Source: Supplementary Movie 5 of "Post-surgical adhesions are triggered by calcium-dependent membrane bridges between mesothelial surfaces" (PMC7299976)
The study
The authors investigate how scar-like adhesions between organ surfaces begin, using human mesothelial cells grown on beads and a mouse surgical model. In the mouse model the peritoneal and facing cecal surfaces are brushed, sutures are placed in the peritoneum, and talc is applied. The mesothelium is the single cell layer that covers organs and lines the body cavity.

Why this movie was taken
To follow individual mesothelial cells on injured mouse peritoneum by multiphoton live imaging; the description gives 4-12 h after injury. Mice are tamoxifen-treated Procr-CreERT2-IRES-tdTomato; Rosa26-mTmG. Green is membrane GFP in Procr-lineage cells, which the authors use as a mesothelial label; only part of the mesothelium is labelled (about 50%). Red is presumably tdTomato, mainly the membrane form in unrecombined cells. One 3D-rendered view with a white frame and ruler ticks; scale bar 50 µm. The printed clock runs from 0:00:00 to about 4:10:48 (probably h:min:s); how it maps onto 4-12 h is not stated, nor is the frame interval. Whether the tissue was in the animal or excised is unclear.

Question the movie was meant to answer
How do the labelled mesothelial cells look and behave over the hours after injury, and does this change with time?

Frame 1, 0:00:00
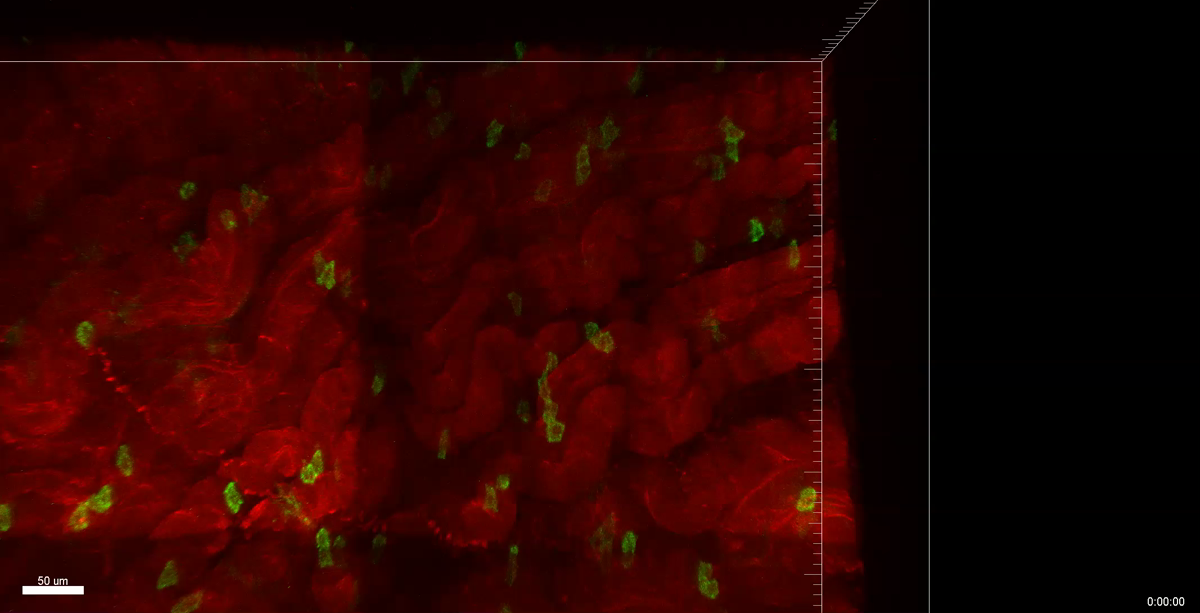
The mesothelium is a single sheet of flat cells, held together by junctions, that covers the abdominal wall and organs and keeps their surfaces slippery. Beneath it lie a thin basement membrane and connective tissue. Brushing and talc disturb this lining; in other work, damaged serosa collects fibrin, and surviving mesothelial cells can loosen, migrate or take on fibroblast-like traits. Here, membrane GFP marks Procr-lineage cells, outlining their bodies and any protrusions, so the movie can test whether individual cells stay put, change shape, move or disappear after injury.

At the start of the clock, already some unstated time after injury, the GFP-positive cells are mostly angular: polygonal, wedge-shaped or elongated, typically about 20–25 µm long and roughly one and a half times as long as wide, without obvious long protrusions. Only a minority look round. Most sit alone, though a few touch as pairs or a short chain, possibly remnants of a continuous sheet. They are much sparser than one would expect if half of an intact sheet were labelled; cell loss is one explanation, but local recombination efficiency, cells outside the imaged depth or unlabelled neighbours could also account for it. The tdTomato-bearing tissue forms thick, winding folds or bundles crossed by fine fibres and beaded strands, whose identities I cannot assign. One frame cannot show whether these small, separated cells are resting, retracting or dying.

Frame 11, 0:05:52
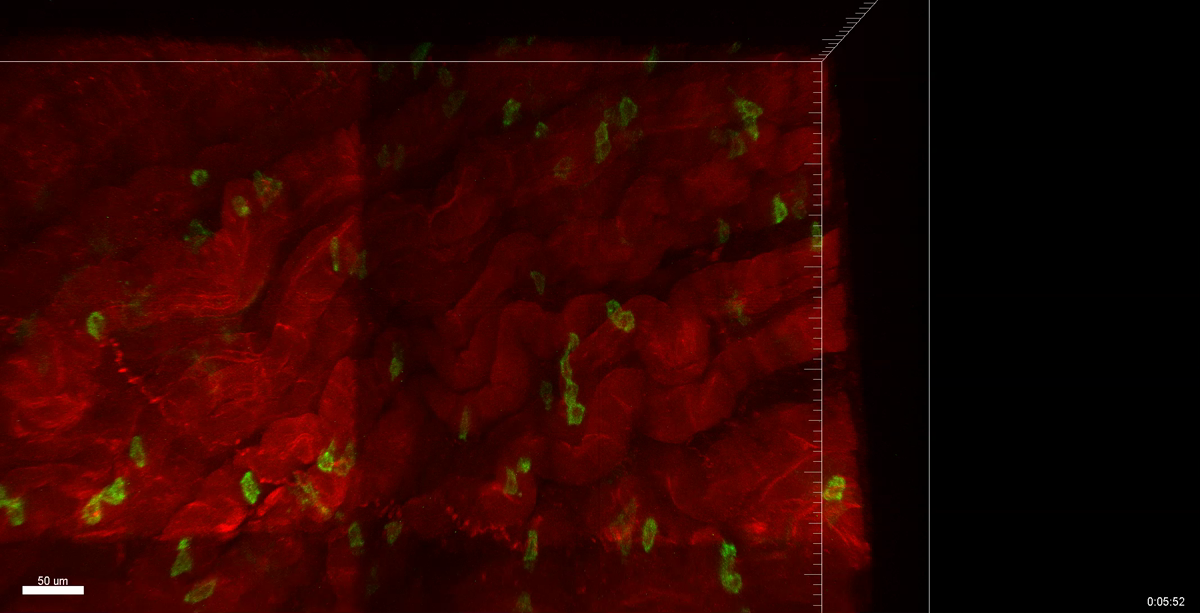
The labelled mesothelial cells appear to be staying attached to their local surface while the tissue beneath them moves. Between about 1:46 and 5:52, the GFP-positive cells and the neighbouring tdTomato folds shift together in steps by roughly 10–25 µm. That is several micrometres per minute, much faster than epithelial crawling and shared by cells that do not touch, so it is not migration. The shift is larger toward the free edge of the imaged region, so the peritoneum may also be stretching or settling as well as drifting. Muscle tone, breathing if the animal is alive, or relaxation of the mount could each cause this.

Relative to the folds, cells hold their places: the short chain and the adjoining pair stay joined, and I see no clear new protrusions or rounding. The cell that looks clipped beside the stitched image boundary has been carried into it, not lost. Six minutes is too short to rule out slow migration or shape change.

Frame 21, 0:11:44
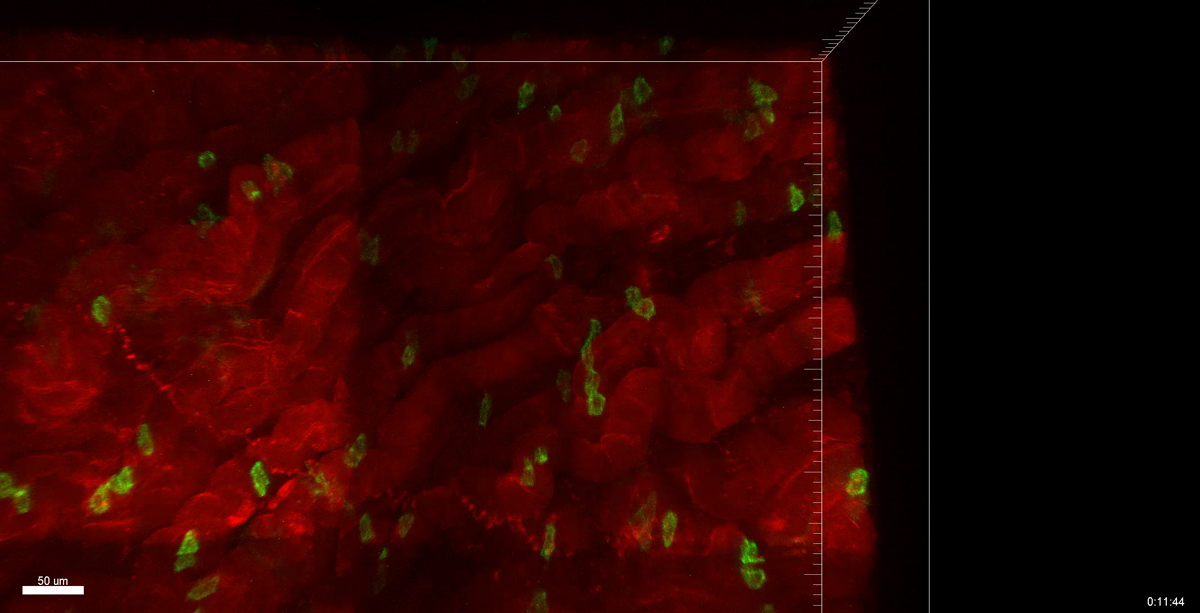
The deep tissue has reorganised abruptly while the labelled mesothelial cells above it kept their arrangement. Between the volumes at about 5:52 and 8:48, the winding tdTomato bundles beside the GFP-positive chain swung from a looped course to straighter, oblique paths, and a bright patch appeared near the neighbouring pair, then partly dimmed by 11:44. These bundles, about 30–40 µm wide, are probably slack abdominal-wall muscle fibres. Contraction, release of tension or damage to a fibre could explain so sudden a change; cell crawling could not.

The chain and pair travel roughly 20 µm with the tissue but keep their spacing and outlines, so they are probably held in a surface layer that can slide over the bundles. This corrects my earlier claim that cells and folds move together. A new volume arrives only about every three minutes and is held on screen between, so the stepwise motion is a sampling effect and the true speed of the swing is unknown. Labelled cells missing at the stitched boundary are not evidence of death, and I see no independent migration or new protrusions.

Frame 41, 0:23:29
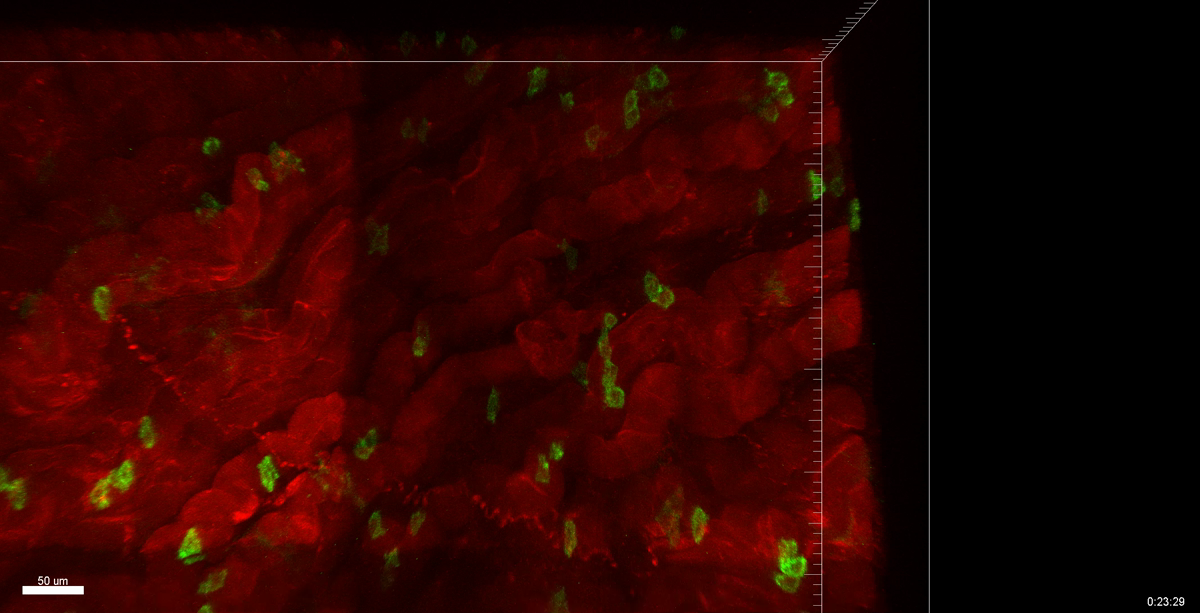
The peritoneal surface is still being slowly stretched, and the labelled mesothelial cells ride passively on it. Cells in the interior shift sideways by less than about 10 µm in 12 minutes, the chain and pair by about 15 µm, and cells near the free edge by up to 30 µm. Neighbours move in the same direction at graded speeds, so the tissue is probably creeping or relaxing; independent crawling would give each cell its own path. One edge cell is carried out of the imaged volume, not lost to death.

Beneath the surface, a bundle beside the chain changes quickly between about 13:30 and 15:51, then holds a curled, cup-like end. If it is muscle, that fits a slack or damaged fibre recoiling or buckling, though I cannot see whether it broke.

The chain and pair stay joined, and most labelled cells remain compact without clear protrusions. Contacts in these small groups therefore withstand the strain so far. Reshaping of the cluster crossing the stitched boundary cannot be trusted.

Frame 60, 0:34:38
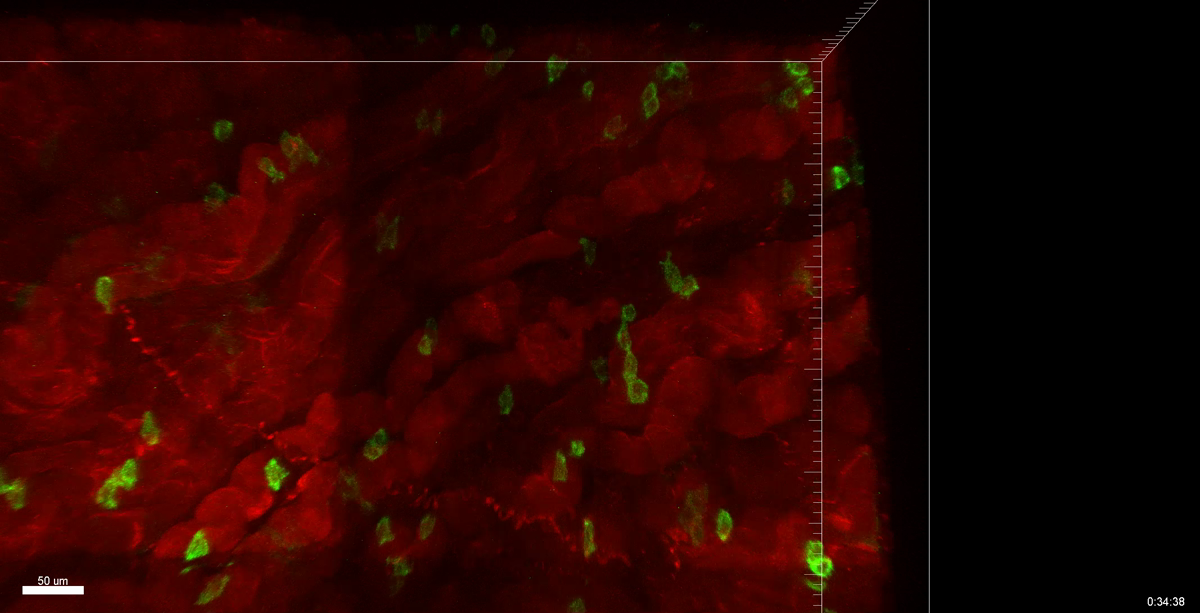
One labelled mesothelial cell now appears to change shape on its own, the first clear case so far. In the pair near the chain, the upper cell pushes out a narrow tip between about 25:15 and 27:00, and by 34:38 it has become elongated and tapered, roughly 8–10 µm longer, while its partner stays compact and attached. The tip lengthens beyond the shared tissue drift, so actin-driven protrusion into space beside the pair is likely, perhaps an early step in loosening or spreading. A cell edge drawn out by local strain would look similar, and the cell body has not yet migrated.

The chain stays connected, but its links look thinner and its end cells rounder, which could reflect stretching or cell contraction with the junctions still holding. Most other labelled cells remain compact and ride the same graded creep, up to about 20 µm.

Below them, the bundles keep rearranging: one crumples and brightens near the pair around 32:53, and the cup-like end has become a rounded mass. The presumed slack muscle is therefore still moving, and could itself be straining the cells above.

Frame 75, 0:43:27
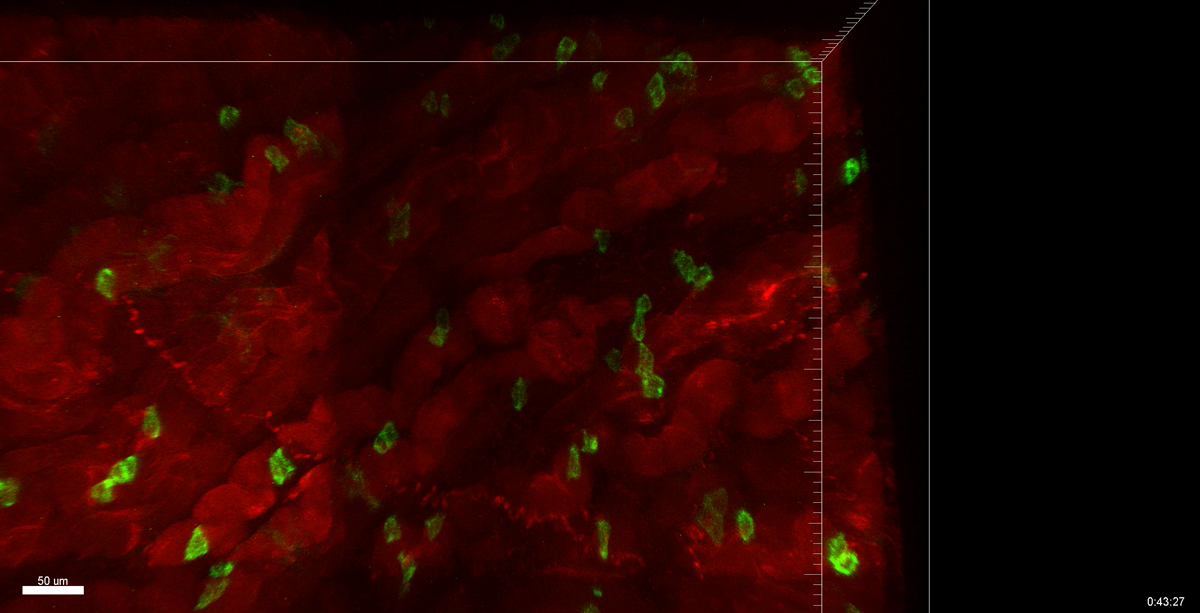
The protruding mesothelial cell has pulled its tip back, so its shape change was transient. In the pair near the chain, the upper cell's narrow tip shortens from about 37:34 and is nearly gone by 43:27, leaving a blunt cell still touching its partner. That corrects my suggestion of an early step in loosening or spreading: probing followed by retraction, or a membrane tether recoiling as local strain eased, fits better.

Beneath these cells, a broad tdTomato bundle collapses between 38:45 and 40:31, leaving bright, wavy strands that partly fade by 43:27. If it is muscle, a damaged fibre may have hypercontracted, its slack membrane folding and so concentrating the membrane tdTomato, though stretched vessels, nerves or connective tissue could look similar.

The chain rides about 12 µm with the tissue and does not break. Its top two and bottom two cells remain joined by a thin neck, so contacts evidently survive even this abrupt movement. Other labelled cells stay mostly compact, drifting by graded amounts up to about 20 µm, with no clear independent migration.

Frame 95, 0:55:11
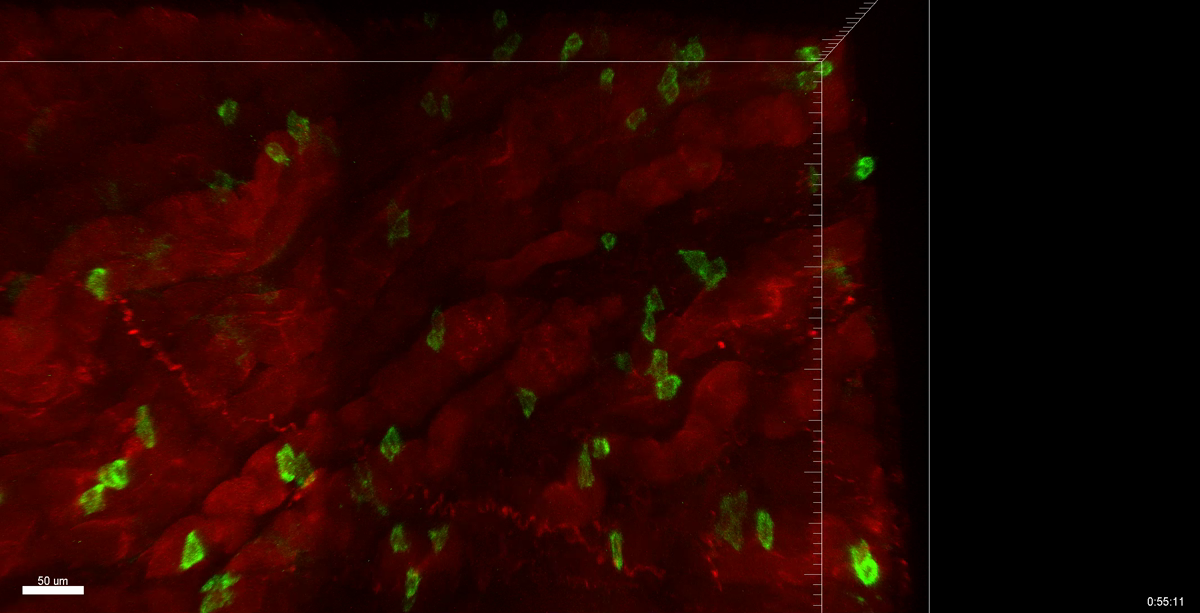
The mesothelial chain now appears to lose its middle link, the first sign of a cell contact giving way. The thin neck between its upper and lower pairs still joins them at 49:19, but a gap of several micrometres has opened by 53:25 and persists at 55:11. The chain lengthens slightly as the gap opens, so local strain, contraction of the cells on either side, or both could have pulled the junction apart. A tether too thin to detect may remain. Each pair still holds together, so this is not wholesale dispersal.

The upper cell of the neighbouring pair becomes active again: it broadens after 49:19, then draws out a pointed corner by 55:11 while staying attached. This second shape change strengthens the case for repeated protrusion and retraction, though strain could still contribute.

Labelled cells on opposite sides of the tissue drift apart by roughly 5–20 µm, consistent with continued stretching. Beneath them, the bright, wavy strands fade mainly between 45:12 and 47:33, as the collapsed bundle settles or leaves the rendered depth.

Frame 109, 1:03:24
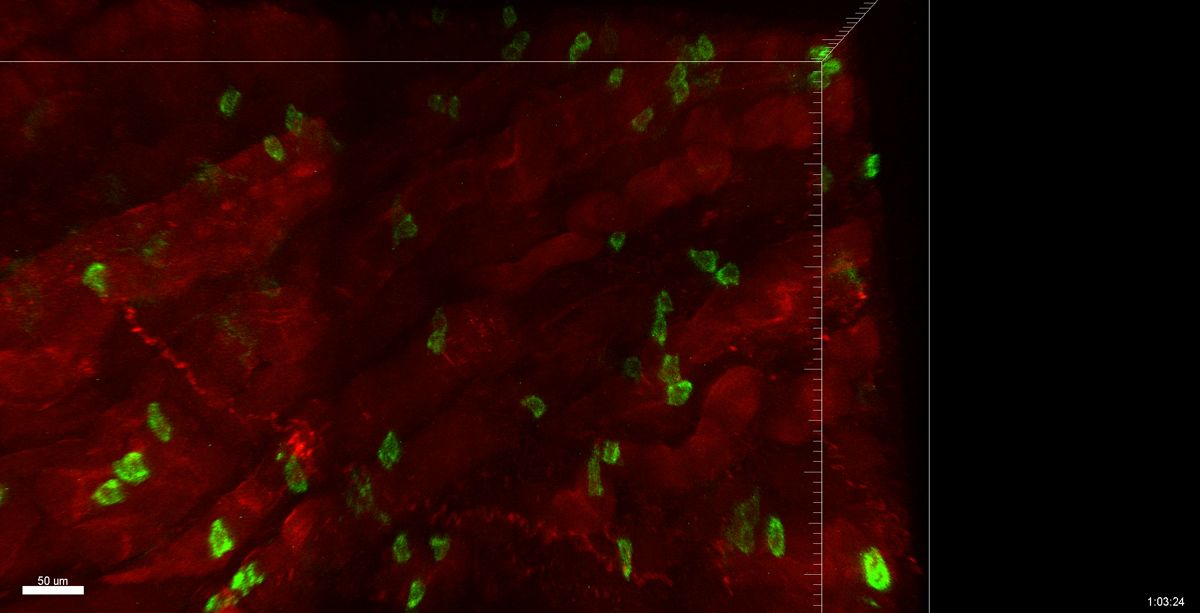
One labelled mesothelial cell may be breaking up or detaching. Of two touching cells near the end of the beaded strand, the neighbours part by 0:58:07 as the underlying bundle straightens. Between 0:59:18 and 1:02:14, one dwindles to small GFP-positive fragments while a tdTomato-bright cluster, about 25 µm across, appears over the site. At 1:03:24 only the other cell remains clearly outlined. The cluster could be leukocytes gathering at a damaged cell, or membrane folds from a recoiling strand or fibre; its sudden appearance beside moving tissue keeps the second possibility strong. The cell might instead have been covered or tilted, and the nearby stitched boundary adds doubt, so death is unproven.

In the pair near the chain, the upper cell withdraws its pointed corner and both cells become compact, joined by only a narrow contact. This again fits probing followed by retraction, now with a weakened junction. The chain's gap persists. Cells nearby move from almost nothing to about 25 µm, so strain remains local, with no clear independent crawling.

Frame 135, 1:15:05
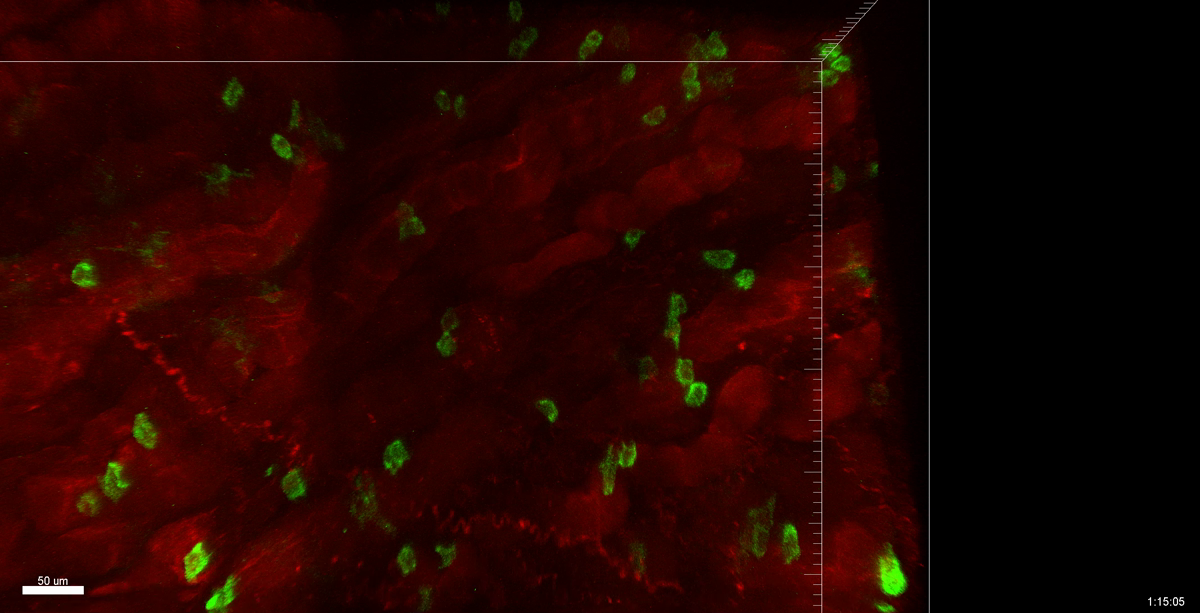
More labelled mesothelial cells are now rounding and loosening from their neighbours. In the pair near the chain, the narrow contact gives way late, leaving a gap of a few micrometres by 1:15:05; the lower cell is round, while the upper one lies elongated. The chain's lower pair is also rounder, with less contact. Away from these, the cell at the upper end of the beaded strand changes from wedge-shaped to nearly circular. Cortical contraction with weakening adhesion probably explains this better than tissue strain alone, which would tend to elongate cells.

At the possible break-up site, a rounded GFP-positive body reappears beside the surviving cell at 1:07:27, then dwindles to faint specks. Detachment or fragmentation remains plausible, but its return shows that tilt or covering contributed to the earlier loss. The tdTomato cluster shrinks into a beaded row continuous with the strand, making recoiled membrane or fibre likelier than gathered leukocytes.

Cells dimming near the edges may be leaving the imaged volume as tissue drifts.

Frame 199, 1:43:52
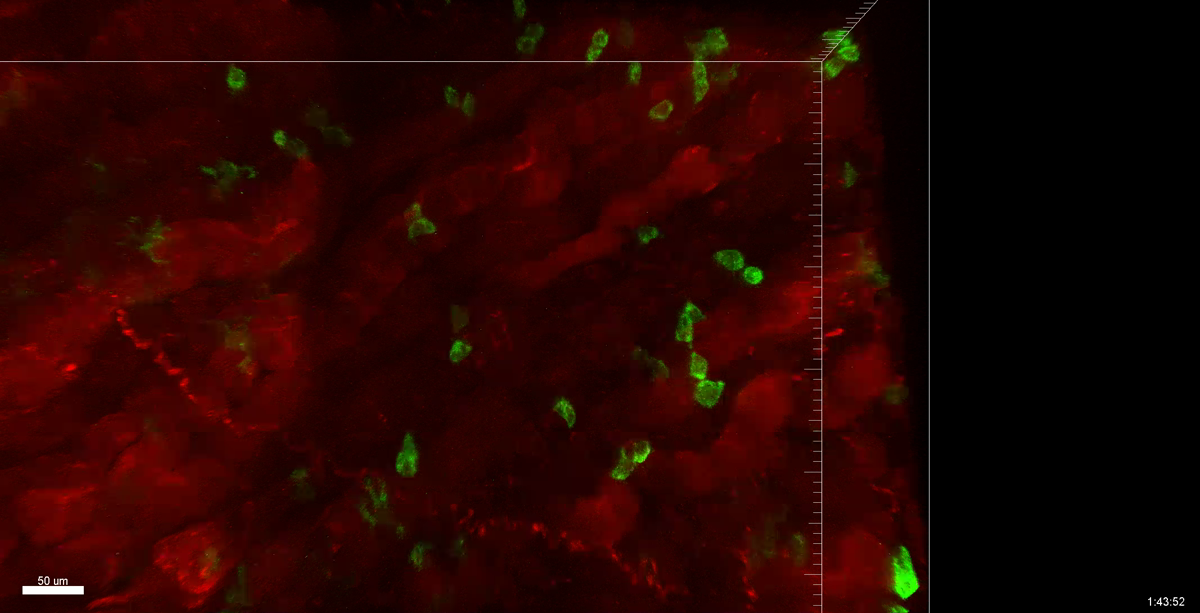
The mesothelial contacts that seemed to be failing are recovering, so the earlier loosening was not a one-way path to dispersal. In the pair near the chain, the gap closes gradually and the cells touch again, although the lower one stays round and compact. In the chain, a tapered tail from the upper cells spans the remaining gap of about 6 µm and meets the lower pair by about 1:21; a thin link is still seen at 1:43:52, so my earlier "lost" link was probably a stretched tether or a contact that can re-form. The chain's end cell also broadens from about 18 to 24 µm and becomes angular, which suggests respreading rather than progressive rounding.

Beneath them, a tdTomato bundle shows a bright, crumpled end at 1:29:29, which recoils roughly 50 µm by the next volume, about three minutes later, and then settles into a club. A torn, hypercontracted muscle fibre is likely.

Across the stitched boundary, the labelled cells beside the beaded strand fade in place, one after another, over about ten minutes: two of a cluster from about 1:15, the third cell and the one at the strand's upper end from 1:18, and the next below them from 1:21. None recovers by 1:43:52. A gradual, spreading loss of signal without movement or fragments suggests that this part of the surface is sinking or being covered, though detachment remains possible.

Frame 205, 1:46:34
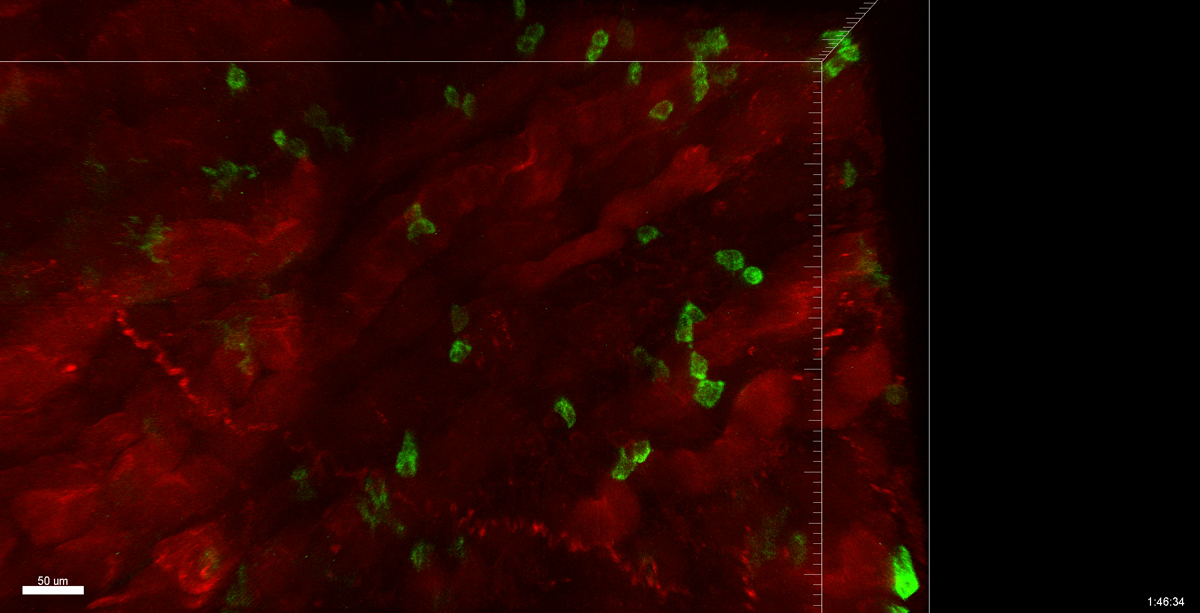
The labelled mesothelium can be judged neither quiet nor active over these nearly three minutes, because the volume recorded at 1:43:52 is simply held on screen until the next one arrives. Nothing shifts at all; the tdTomato background only gains grain as the held image is redrawn. This stillness is therefore not evidence that the tissue has relaxed, that the re-formed contacts are stable, or that cells stop moving when the bundles do.

The held view does give a clear picture of the state reached. The pair near the chain is in contact, with its lower cell round and its upper cell oval. The chain keeps its thin middle link and its broad, angular end cell, so cells joined to one another still range from round to spread. Beneath them, the broad bundle beside the chain's end cell has a smooth, bulging outline, the rounded mass below the chain is intact, and the recoiled bundle keeps its club-like end. If these are muscle fibres, some have torn or contracted while their neighbours have not.

